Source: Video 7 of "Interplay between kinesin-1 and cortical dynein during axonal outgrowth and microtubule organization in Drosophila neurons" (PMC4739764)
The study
The authors culture neurons from brains of third-instar Drosophila larvae, and use S2 cells, to ask how microtubule motors affect process outgrowth and the orientation of microtubules. They image markers of microtubule plus-ends and minus-ends at different stages.

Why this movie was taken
It compares control neurons (elav-Gal4) with neurons expressing either of two different shRNAs against dynein heavy chain (DHC) under elav-Gal4, all cultured for 48 h. EB1-GFP (shown in grey) marks growing microtubule plus-ends, seen as moving comets. Spinning-disk confocal; the methods give one image every 2 s for 1 min for EB1 comets. Scale bars 10 µm. The file opens with a text card; the three neurons appear to follow one another, but the order and exact layout are not certain from the two frames seen. Arrows drawn by the authors give comet direction: green, toward the neurite tip (plus-end-out); magenta/purple, toward the cell body (plus-end-in). No clock is visible in the frames seen.

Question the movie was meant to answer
In which directions do EB1 comets travel along the axon in control and in DHC-shRNA neurons, and does this differ between them?

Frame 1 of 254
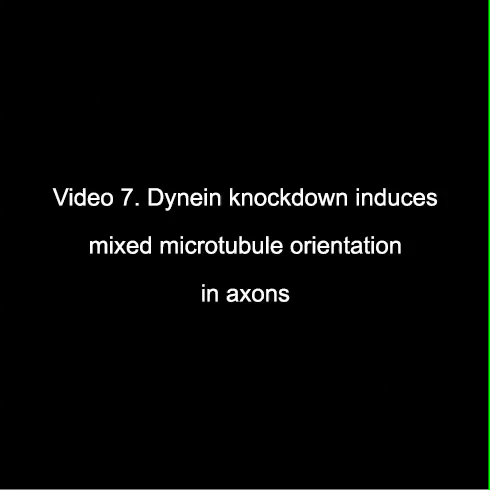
The system is the microtubule array inside axons of cultured Drosophila larval brain neurons. Each microtubule has a fast-growing plus-end and a minus-end. EB1 binds the freshly polymerised lattice behind a growing plus-end and falls off as that lattice matures, so EB1-GFP forms a comet whose heading reports the polarity of the microtubule beneath it. EB1 says nothing about microtubules that are not growing.

In mature axons, other work finds nearly all plus-ends pointing toward the tip, an arrangement that lets kinesin-1 carry cargo outward and dynein carry it back. Early neurites in these cultures are known to be more mixed, with kinesin-1 sliding microtubules minus-end first against the membrane. Dynein walks toward minus-ends; if anchored at the cortex, it would push microtubules plus-end first, driving wrongly oriented ones back to the cell body and leaving plus-end-out ones in the axon. Knocking down dynein heavy chain, the motor subunit, tests whether that sorting is needed. Two different shRNAs guard against off-target effects.

No neuron is visible yet: the opening card only states the authors' conclusion, that dynein knockdown gives mixed orientation in axons. The comets must show whether control axons are uniform and knockdown axons are not.

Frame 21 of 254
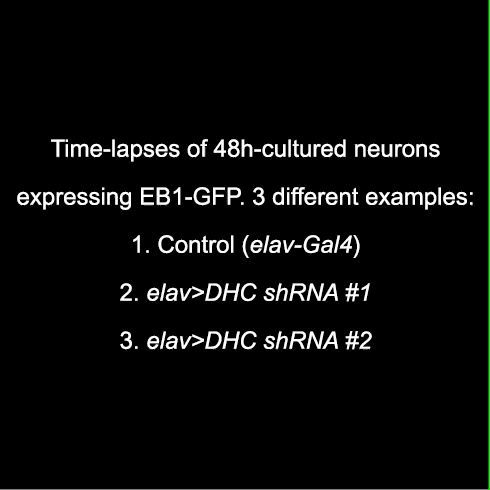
No neuron is on screen yet, so nothing can be said about microtubule behaviour; a second card now sets the order as a control neuron, then DHC shRNA #1, then DHC shRNA #2, all at 48 h in culture.

The design matters for reading the comets. elav-Gal4 is known to be active in neurons, so the knockdown probably began in the larval brain, before these cells were dissociated and regrew their processes. Dynein would then be scarce throughout outgrowth, though leftover heavy chain could make the loss incomplete. By 48 h a control axon should have had time to clear wrongly oriented microtubules, so plus-end-in comets persisting in knockdown axons would point to failed sorting rather than to youth. The control carries the driver alone, and each condition is represented by one example, so agreement between the two shRNAs will carry much of the weight.

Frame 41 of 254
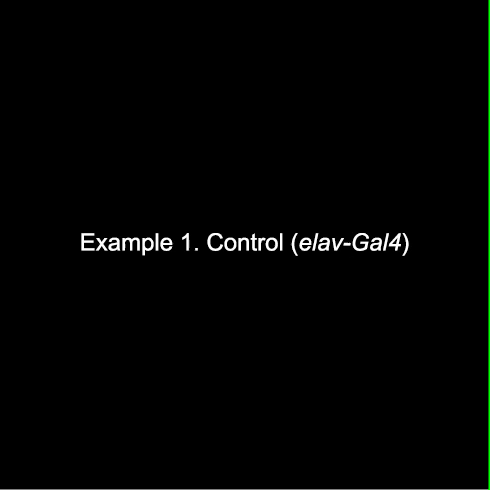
No neuron has appeared yet, so microtubule behaviour is still unseen; the card only names the next cell as the control, which carries elav-Gal4 without a DHC shRNA and so should have normal dynein.

This cell sets the baseline. If cortical dynein has finished sorting by 48 h, nearly every EB1 comet in its axon should run from the cell body toward the tip. In other cultured Drosophila larval neurons, plus-ends grow at about 5 µm per minute whichever way they point (PMC9550224), or roughly 0.1 µm per second, so a comet should advance about 0.2 µm between 2 s images and several micrometres in a minute if growth persists, enough to read its heading. Only comets within the axon test the idea, because those in the cell body have no tip-ward reference. A few inward comets would not refute sorting: even in mature axons about 5% of microtubules are reported to be reversed (PMC9550224), and local nucleation could probably add an occasional one.

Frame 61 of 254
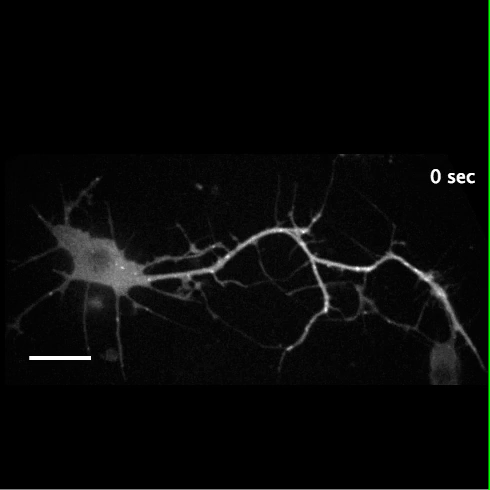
The control neuron has by 48 h built one dominant axon, at least 60 µm long against the 10 µm bar, which leaves the cell body, forks, and continues past a neighbouring cell. Many thinner processes surround the cell body and branch off the axon.

EB1-GFP is spread through the cytoplasm, dimmer over the nucleus, which fits a large soluble pool that exchanges with plus-ends. The axon shaft outshines the thicker cell body, so EB1 there is probably concentrated on a dense microtubule bundle, through many overlapping plus-ends or weak binding along the lattice when EB1 is abundant. Small bright spots near the nucleus and along the axon are candidate comets, but spots could also be stationary aggregates until they move.

This is time 0, so no heading can be read yet. The cell body gives a clear reference: in the axon, movement away from it will mean plus-end-out.

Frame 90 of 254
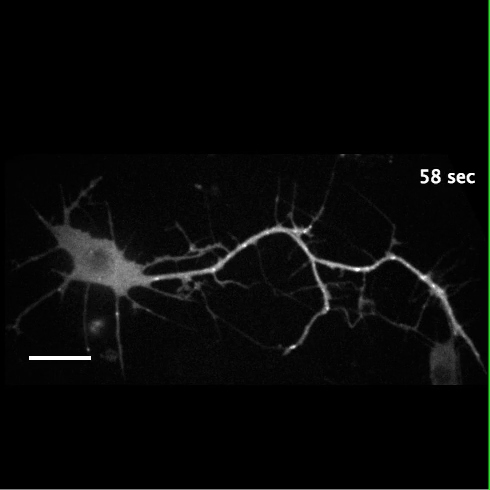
The control axon grows its microtubules mainly toward the tip. Followed at 2 s steps, EB1-GFP comets move away from the cell body in the proximal shaft, in the main branch beyond the fork and in the side branch, mostly at about 0.05–0.13 µm/s. Each can be followed for only about 0.5–2 µm before it fades or merges with others in this dense array. The shaft and fork stay in place, so this growth is internal.

The array may not be perfectly uniform. Late in the minute a small spot on the arch before the fork shifts about 2 µm toward the cell body at comet-like speed, and a weaker one farther out drifts inward by about 1 µm. Either could be a reversed microtubule or a bulge of the shaft edge, and a few would not undo the outward bias.

The thin processes remodel faster. One beyond the fork buckles into a kink in the last 20 s, and the side branch's faint terminal extension swings round and is gone by about 44 s. These are probably actin-driven, though actin is unlabelled.

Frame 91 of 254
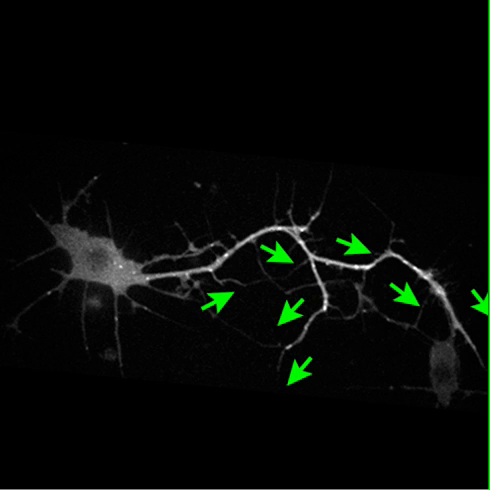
The control axon is scored as uniformly plus-end-out: all seven of the authors' arrows, along the shaft and both branches beyond the fork, point away from the cell body, and none marks an inward comet. That agrees with the outward comets that dominated the preceding minute, although the one or two small inward-moving spots seen there were not scored. Microtubules in both branches share the shaft's main polarity, giving kinesin-1 an outward route down either one. This is the baseline expected if dynein has finished its sorting, though polarity alone does not show that dynein produced it.

The arrows cover only the main axon and its side branch, so polarity in the thin processes around the cell body stays unknown.

The neuron itself did not change here. The spots near the nucleus, the side branch's terminal extension and the unkinked process are back because the arrows lie on the 0 s image, held still, so nothing has regrown.

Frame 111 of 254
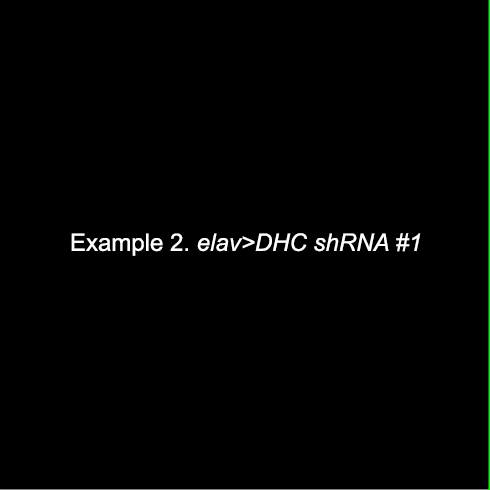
No neuron is visible here, so microtubule behaviour is unseen for the moment; the card ends the control and introduces a different cell, one expressing the first DHC shRNA.

If cortical dynein normally clears reversed microtubules, this cell should keep a mixed array, with comets running both toward the tip and back toward the cell body in the same axon. Kinesin-1 is not targeted, so it could still slide microtubules minus-end first into the process, with too little dynein to remove them. If comets run only outward, either dynein is dispensable for polarity or enough heavy chain remains.

Inward comets would show that polarity is mixed, but not how it arose. Dynein also carries cargo toward the cell body, so its loss could act indirectly, for instance by misplacing sites that nucleate microtubules. The fair comparison is with the control's main shaft and branches, the only places where its comets were scored.

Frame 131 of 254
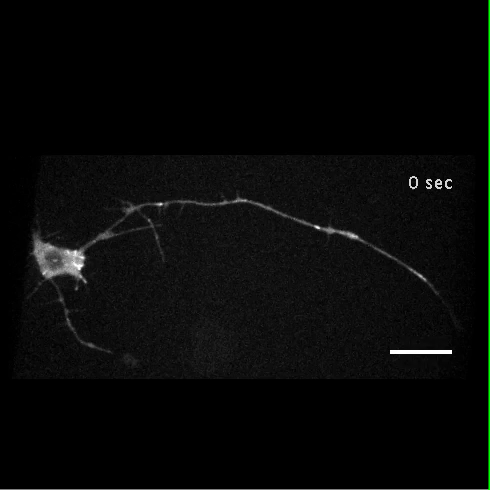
The neuron expressing DHC shRNA #1 has still built one dominant axon by 48 h, about 70 µm long against the 10 µm bar and comparable to the control's stretch of at least 60 µm. Outgrowth of this axon therefore did not fail outright, probably because kinesin-1 still drives extension or some dynein remains. One cell cannot show whether axons are shorter on average. The axon gives off two thin branches near the cell body, and a separate, shorter process leaves the soma.

EB1-GFP marks short streaks in the cell body beside the axon's exit, and bright elongated spots at several places along the shaft, out to its distal part. These are probably growing plus-ends, so polymerisation appears to continue far from the soma, though a swelling or a stationary cluster could look similar.

This is time 0, so polarity is still unread: the test is whether any of these axonal spots move back toward the cell body.

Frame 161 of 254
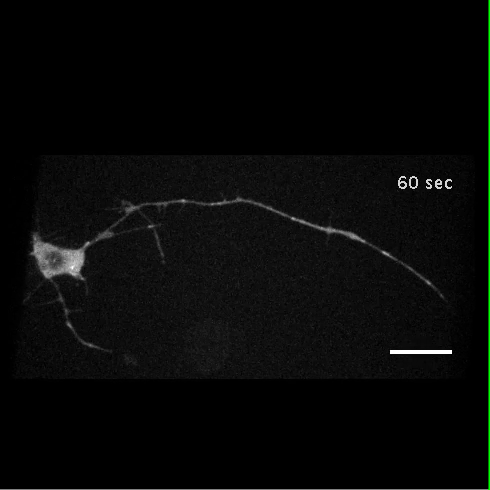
Microtubules in this dynein-depleted axon grow in both directions, so the array is mixed. In the distal shaft, one EB1-GFP comet leaves the swelling and runs about 7 µm toward the tip, and another farther out does likewise, both at about 0.12 µm/s. Between them a third appears at about 20 s and runs inward at 0.13 µm/s; the gap between the opposing pair shrinks from about 6 to 4 µm between 30 and 40 s, and they meet at about 52 s. On the soma side of the swelling, two comets run inward from about 20 s to the end, by about 3 and 4 µm, and a shorter inward run appears in mid-axon. Nearer the soma, one comet runs outward.

Similar top speeds both ways fit polymerising plus-ends, with dynein loss affecting orientation rather than growth. The swelling stays put, so part of the bright shaft signal was not comets. Failed clearance of reversed microtubules is the likely cause, but local nucleation remains possible. The shaft does not lengthen appreciably; a faint terminal stretch of about 5 µm disappears between 4 and 8 s, having retracted or left the focal plane.

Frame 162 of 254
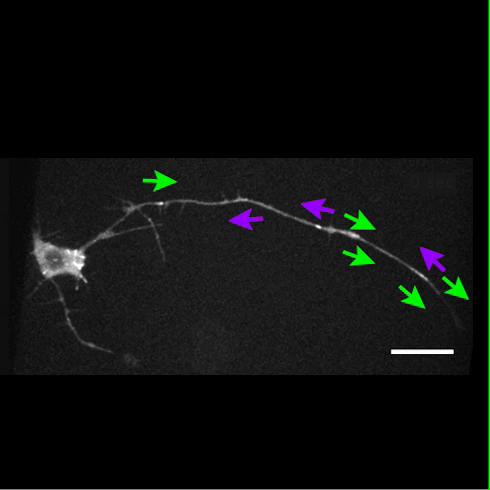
The authors' scoring agrees that this dynein-depleted axon holds a mixed microtubule array: five arrows mark plus-ends growing toward the tip and three mark plus-ends growing back toward the cell body, against seven outward and none inward in the control. The arrows give headings, not the proportion of reversed microtubules, and counts this small from one cell need the second shRNA.

The reversed plus-ends are spread over about 30 µm of the middle and distal shaft and share it with outward ones, so they are not confined to one site. Around the swelling, outward arrows lie tipward and an inward arrow somaward, which could suggest nucleation there. The inward arrow beyond it cannot come from that source, so failed clearance along the axon remains the simpler explanation. Dynein loss could also act on growth: in similar cultured neurons, DHC RNAi reduced plus-end-out growth near the axon tip as well as lowering orientation (PMC9550224).

The neuron itself has not changed: the longer faint tip is back because the arrows lie on the 0 s image, so nothing has regrown.

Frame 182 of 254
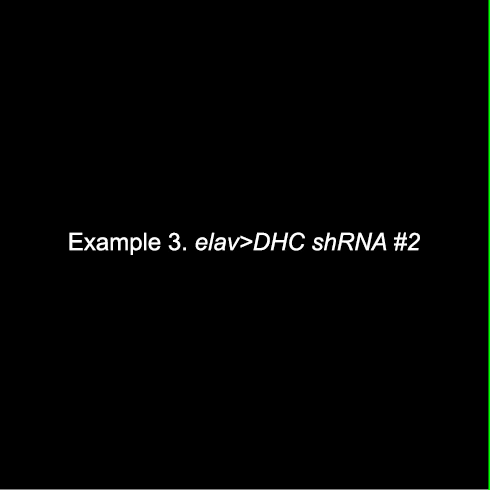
No new microtubule behaviour is visible. The axon carrying DHC shRNA #1 keeps exactly the same EB1-GFP pattern, spot for spot, until the card introduces a different neuron expressing DHC shRNA #2. Growing plus-ends would not stand still like this, so the pause belongs to the held 0 s image under the arrows and is not a halt in polymerisation.

The second shRNA tests whether the reversed microtubules come from losing dynein. Two hairpins with different target sequences should share few unintended targets, so inward comets in this axon too would make an off-target cause unlikely. They would not separate failed cortical sorting from indirect effects of lost dynein transport, because both hairpins deplete the same motor. If comets run only outward, weaker knockdown or variation between cells could explain it as well as an off-target effect of the first hairpin. Inward comets far from any swelling would weigh most against a local nucleation source.

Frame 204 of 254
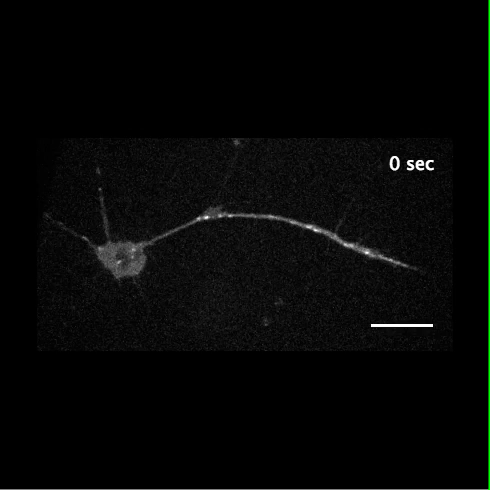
The neuron expressing DHC shRNA #2 has also built one dominant axon by 48 h, so neither knockdown cell failed to polarise in shape. The axon is about 48 µm long against the 10 µm bar, shorter than the other two, but one cell cannot tie that to dynein loss. Two short processes leave the soma elsewhere.

EB1-GFP forms bright spots near the nucleus, at a flat swelling about 11 µm along the axon, and in the distal half, where the shaft widens. These are candidate growing plus-ends. The stretch between soma and swelling is dimmer and almost free of spots, so few plus-ends may be growing there at this instant, or the bundle may be thinner.

This is time 0, so no heading is known. The distal spots lie 15 µm or more beyond the swelling; if any run toward the cell body, nucleation at that swelling could not explain them, though the distal widening might.

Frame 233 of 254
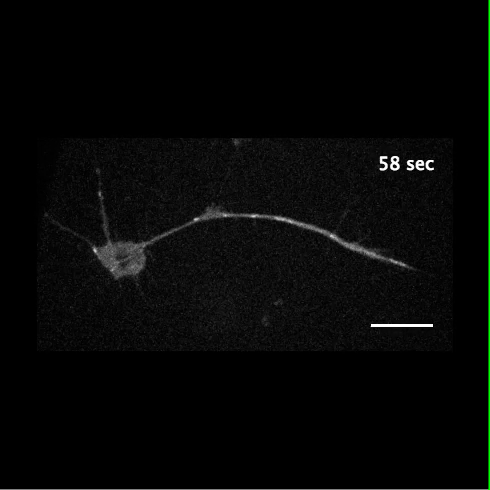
Microtubules in this second dynein-depleted axon grow in both directions, so a mixed array now appears with both shRNAs and an off-target cause becomes less likely. In mid-axon, a bright EB1-GFP spot moves steadily inward by about 6 µm in 58 s, and one ahead of it covers more than 7 µm, ending just short of the swelling; at about 0.10 and 0.13 µm/s, both fit polymerisation. A third runs inward between them, and another passes through the swelling toward the soma. Against this flow, one comet leaves the swelling and runs outward about 8 µm at 0.13 µm/s for the whole minute, crossing the inward comets. Shorter outward runs appear beside the soma and in the distal widening.

The mid-axon inward comets approach the swelling from its distal side, which excludes it as their source. In the widening, comets move both ways through the same few micrometres, and one inward comet starts within about 4 µm of the tip. They could have been nucleated there, or could be microtubules that dynein failed to clear. The axon does not lengthen visibly, so this growth is internal.

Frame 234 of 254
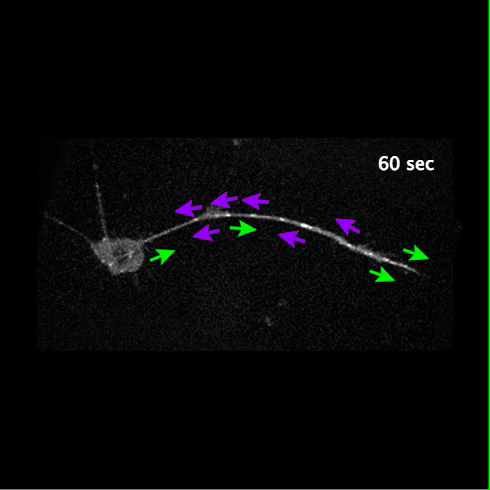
The second dynein-depleted axon also holds a mixed microtubule array by the authors' scoring. Six arrows mark plus-ends growing toward the cell body and four mark plus-ends growing toward the tip, against three and five with the first shRNA and none and seven in the control. This agrees with the two-way comet traffic just seen and strengthens dynein loss as the shared cause, although one cell per condition cannot give proportions.

Reversed plus-ends span about 30 µm, from somaward of the swelling to the distal widening. Outward ones lie by the soma, just beyond the swelling and near the tip. The arrows alone show inward growth somaward of the widening and outward growth beyond it, as nucleation there would give, but the moving comets ran both ways within the widening itself. Failed cortical clearance is therefore likely, with local nucleation still possible.

The neuron did not change: despite the 60 s clock, the EB1 spots are those of the 24 s view, so this is an earlier image held under the arrows and not new growth.

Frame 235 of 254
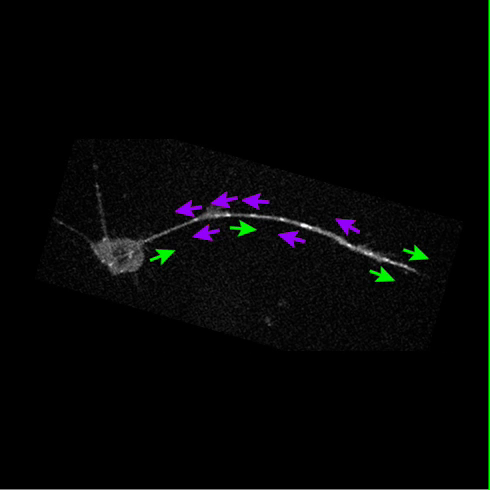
The neuron expressing DHC shRNA #2 shows no new behaviour. Every EB1-GFP spot in the soma, swelling and distal axon is where it was, and growing plus-ends would have shifted about 0.2 µm even in 2 s. This is the same held 24 s image, now without the mismatched 60 s clock. The process on the far side of the soma looks slightly shorter only because the image edge now cuts it off, so it has not retracted.

The unchanged arrows still place an outward plus-end just beyond the swelling, in the same stretch as inward ones, and comets of both headings were seen to cross there, so oppositely oriented microtubules share one segment of axon. Whatever their origin, kinesin-1 there would probably meet tracks leading both ways, which could make outward delivery less reliable, though no cargo is imaged here.

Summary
Microtubules in these axons are polar tracks whose growing plus-ends carry EB1-GFP. In the authors' model, kinesin-1 slides microtubules outward, and cortical dynein later returns reversed ones to the cell body, leaving a plus-end-out array.

By 48 h all three neurons had built one dominant axon, and none visibly lengthened its main shaft during its minute of imaging (the control axon's end lies at the edge of view), so the comet traffic is internal. In the control (0–58 s), EB1 comets moved mainly outward along a stable, forked axon, with one or two small inward-moving spots that the authors did not score. With DHC shRNA #1, comets moved both ways at up to about 0.13 µm/s, and an opposing pair met in the distal shaft at about 52 s. With DHC shRNA #2, two mid-axon comets ran about 6 and 7 µm toward the cell body while another ran about 8 µm outward from the swelling, crossing inward ones. Plus-ends therefore kept growing when dynein was depleted, but many pointed the wrong way. Failed clearance is the likely cause, though it was not seen directly.

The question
Comets ran mainly toward the tip in the control axon but in both directions in both DHC-shRNA axons, so direction differs between them. The authors' arrows give seven outward and none inward in the control (frame 91), five and three with shRNA #1 (frame 162), and four and six with shRNA #2 (frames 234–235). Comets followed at 2 s steps agree: outward bias in the control (frames 61–90), opposing movement with shRNA #1 (frames 131–161) and with shRNA #2 (frames 204–233). Uniform control polarity is less certain than the arrows suggest, because two small inward shifts are unexplained. The movie answers the qualitative question clearly, but proportions only partly, with one cell per condition. It does not show how reversal arises. In similar cultured neurons, DHC RNAi also lowered microtubule orientation, and it reduced plus-end-out growth near the tip (PMC9550224), so lost growth support could contribute alongside failed sliding.

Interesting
1. In the shRNA #2 axon, comets run both ways through the distal widening, and some first appear within it. Local nucleation could contribute reversed microtubules there. Confidence is low, because one inward comet starts near the tip and a new comet can also be an old microtubule resuming growth. Imaging γ-tubulin with EB1, or following regrowth after microtubule depolymerisation, would show whether new comets start there.

2. Inward and outward plus-ends in both knockdown axons grow at about 0.05–0.14 µm/s, close to outward ones in the control (about 0.04–0.13 µm/s), so dynein loss may change orientation without slowing polymerisation. Comets could be followed for up to 7–8 µm in the knockdown axons but only about 2 µm in the control. Confidence in that difference is low, because the control's denser signal hides comets sooner. Kymographs from many axons at matched EB1 levels would test it.

3. The control neuron carries many more thin processes around its cell body and along its axon than either knockdown neuron. Dynein, or the microtubule order it maintains, could support branching or filopodia. Confidence is low, since cell type and brightness may differ. Blinded counts with a membrane or actin marker, plus rescue by shRNA-resistant DHC, would test it.

